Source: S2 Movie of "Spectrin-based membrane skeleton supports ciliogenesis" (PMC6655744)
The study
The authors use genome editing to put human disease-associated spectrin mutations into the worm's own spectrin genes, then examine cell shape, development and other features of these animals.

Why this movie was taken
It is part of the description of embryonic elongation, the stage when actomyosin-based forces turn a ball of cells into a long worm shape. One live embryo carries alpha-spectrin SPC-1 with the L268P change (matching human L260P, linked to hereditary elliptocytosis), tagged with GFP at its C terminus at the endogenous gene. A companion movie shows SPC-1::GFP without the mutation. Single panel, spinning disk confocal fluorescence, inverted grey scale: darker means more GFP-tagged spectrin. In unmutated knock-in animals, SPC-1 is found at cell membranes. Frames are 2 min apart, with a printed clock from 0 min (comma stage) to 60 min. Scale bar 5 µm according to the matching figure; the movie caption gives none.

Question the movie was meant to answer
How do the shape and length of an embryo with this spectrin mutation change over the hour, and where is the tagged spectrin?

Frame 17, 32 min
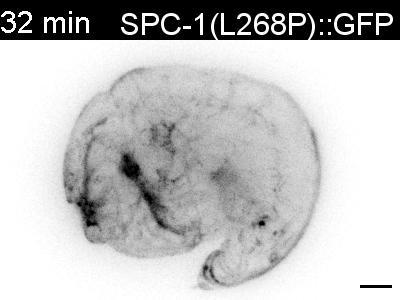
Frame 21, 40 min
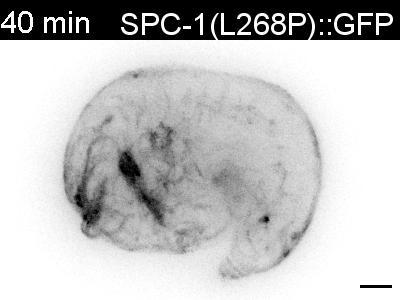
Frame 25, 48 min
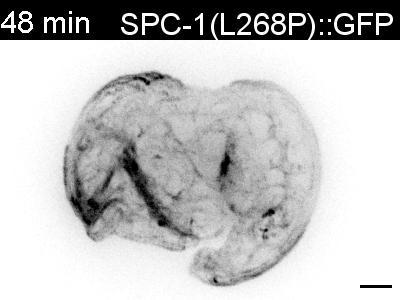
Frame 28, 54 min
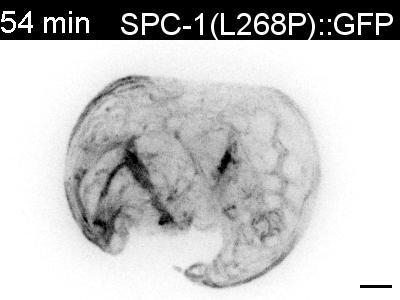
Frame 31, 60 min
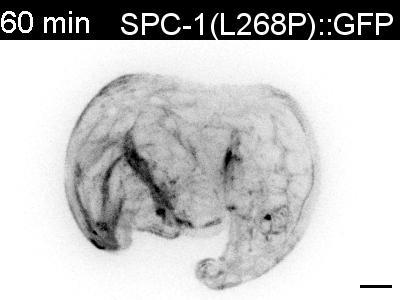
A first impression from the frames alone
The tail gives ground once muscle-like bending begins, as if a length lock were missing. Seen: the tail tip is farthest forward at 50 min, then slips back over the rest of the hour and ends as a rounded curl, while the body bends reversibly. Established: earlier work on SPC-1 with the kinase PAK-1 describes a viscoplastic lock that keeps the length gained between muscle contractions, and embryos lacking both shorten again. Inference: L268P may weaken the ability to hold length as well as to generate it. The notes treat the loss as curling, which remains a strong alternative.

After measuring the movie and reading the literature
Embryo tail pulls back; length loss not shown
In one spectrin-mutant worm embryo the tail tip pulls back about 3 to 4 micrometres between 50 and 60 minutes and ends as a curl, but body length could not be measured and two landmarks farther up the body do not draw closer, so a failure to hold length is not shown.

The claim needs body length, and this movie cannot give it: the midline is folded and partly hidden. Muscle block and pak-1 reduction were not done, and there is only one L268P embryo. The lock idea is therefore untested, and what can be measured gives it little support.

What is seen, in 1 of 1 embryo. The tail edge is farthest forward at 50 min and 24 px (3.7 µm) farther back at 60 min. A faint thread exaggerates this; on the tail body the retreat is about 15 px (2.3 µm), most of it in the last frame, when the tail is a rounded curl. The dorsal outline bends and partly relaxes.

For a posture change. The forward position itself arises in one step, 18 px from 48 to 50 min. The tail is blunt before, thin while forward, and blunt at 60 min. Two trunk landmarks are 38 px apart at 50 and at 60 min; the same measure registers artificial 15% shrinkage in 7 of 7 frames and 8% in 6 of 7. In the unmutated SPC-1::GFP embryo the spot-to-tip distance also drops 14% in one step and 11% over the last two, although its tip makes net progress.

Against it. In the mutant, in-plane tail length falls 16% from 52 to 60 min and visible tail area falls 17-25% from 50 to 60 min. Folding out of view would do this, but so would local shortening. There is no recovery by 60 min. The trunk distance dips to 33 px at 56 min. The trunk pair spans only about 6 µm and does not test the tail. The earlier swing at 36-40 min is spoiled by faint outlines and blur, so I no longer lean on it.

Limits. Focus steps between 46 and 48 min. Contractions are about 40 s apart in normal embryos, so 2 min frames catch arbitrary postures. Methods passages do not say whether frames are planes or projections.

Other movies. Backslips occur in 3 of 3 other embryo movies (6-14 px); a retreat ending in a curl in 0 of 3, all of other genotypes.

Known work. The source paper reports short embryos and dorsal deformation, and its 60 min panel shows the curled tail without comment. PMC11189629 describes retraction with spc-1 and pak-1 both reduced, and muscle-driven bending and torsion. Only the L268P-alone suggestion would be new. Posture change about 75%; true length loss about 10%.

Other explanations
1. Failed length lock (true, lasting shortening): about 10%. For: area and in-plane length fall; no recovery in 10 min. Against: trunk pair unchanged at 60 min; rounding of the end; similar fractional falls in S1. Local shortening of the tail alone is not excluded.
2. Focus or rotation: about 10% as main cause. For: sharpness steps at 46-48 min, and internal structures in view change. Against: sharpness is steady over 50-60 min. The Methods passages do not say whether frames are single planes or projections.
3. Thread ahead of the tip moving or detaching: about 5% as main cause. It affects frames 26-30; the tail body also moves.
Back-and-forth movement unrelated to the mutation is compatible with the best explanation. Backslips: S1 14, 13, 9 px; S4 8 px; S3 6 px.

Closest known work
PMC11189629, opened in passages: nearest. A model of late elongation that cites Lardennois 2019, treats spc-1(RNAi) pak-1(tm403) embryos as retracting because pre-stretch is not kept, and describes muscle-driven bending, rotation and torsion. Same: alpha-spectrin, retraction, and posture changes. Differs: double loss and body length there; one missense embryo and tail-tip position here. Left as new: only the untested suggestion that L268P alone weakens length holding.
Lardennois 2019 itself was not found, so not opened.
PMC3986101, opened by keyword: no match for spc-1, spectrin or retract; its abstract covers the pak-1 pathway.
PMC6655744 (source), opened: short embryos and dorsal deformation.
PMC8278231, not opened: sma-1 and hmp-2 in epidermal morphogenesis.

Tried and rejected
Tail width cuts across the tail: failed, many run into the head (over 100 px) or return 0; not used.
Tip tracking before 36 min: often leaks to the head edge. S1 tip at frames 17-19 also rejected (148, 98, 80 px against about 165 by eye at frame 18).
S1 spot at frames 25 and 26: wrong structure picked (value about 120); not used.
The 38 px swing at 36-40 min, used as strong evidence in my first draft, is downgraded: outline faint, focus poor.
Cell-row span (52 px frame 27, 51 px frame 31, 41-50 between): peak identity uncertain, no positive control; given no weight.
Ring-end and cell-row template tracks: moved with posture or jumped cells.
Whole-body midline: not traceable in one view.

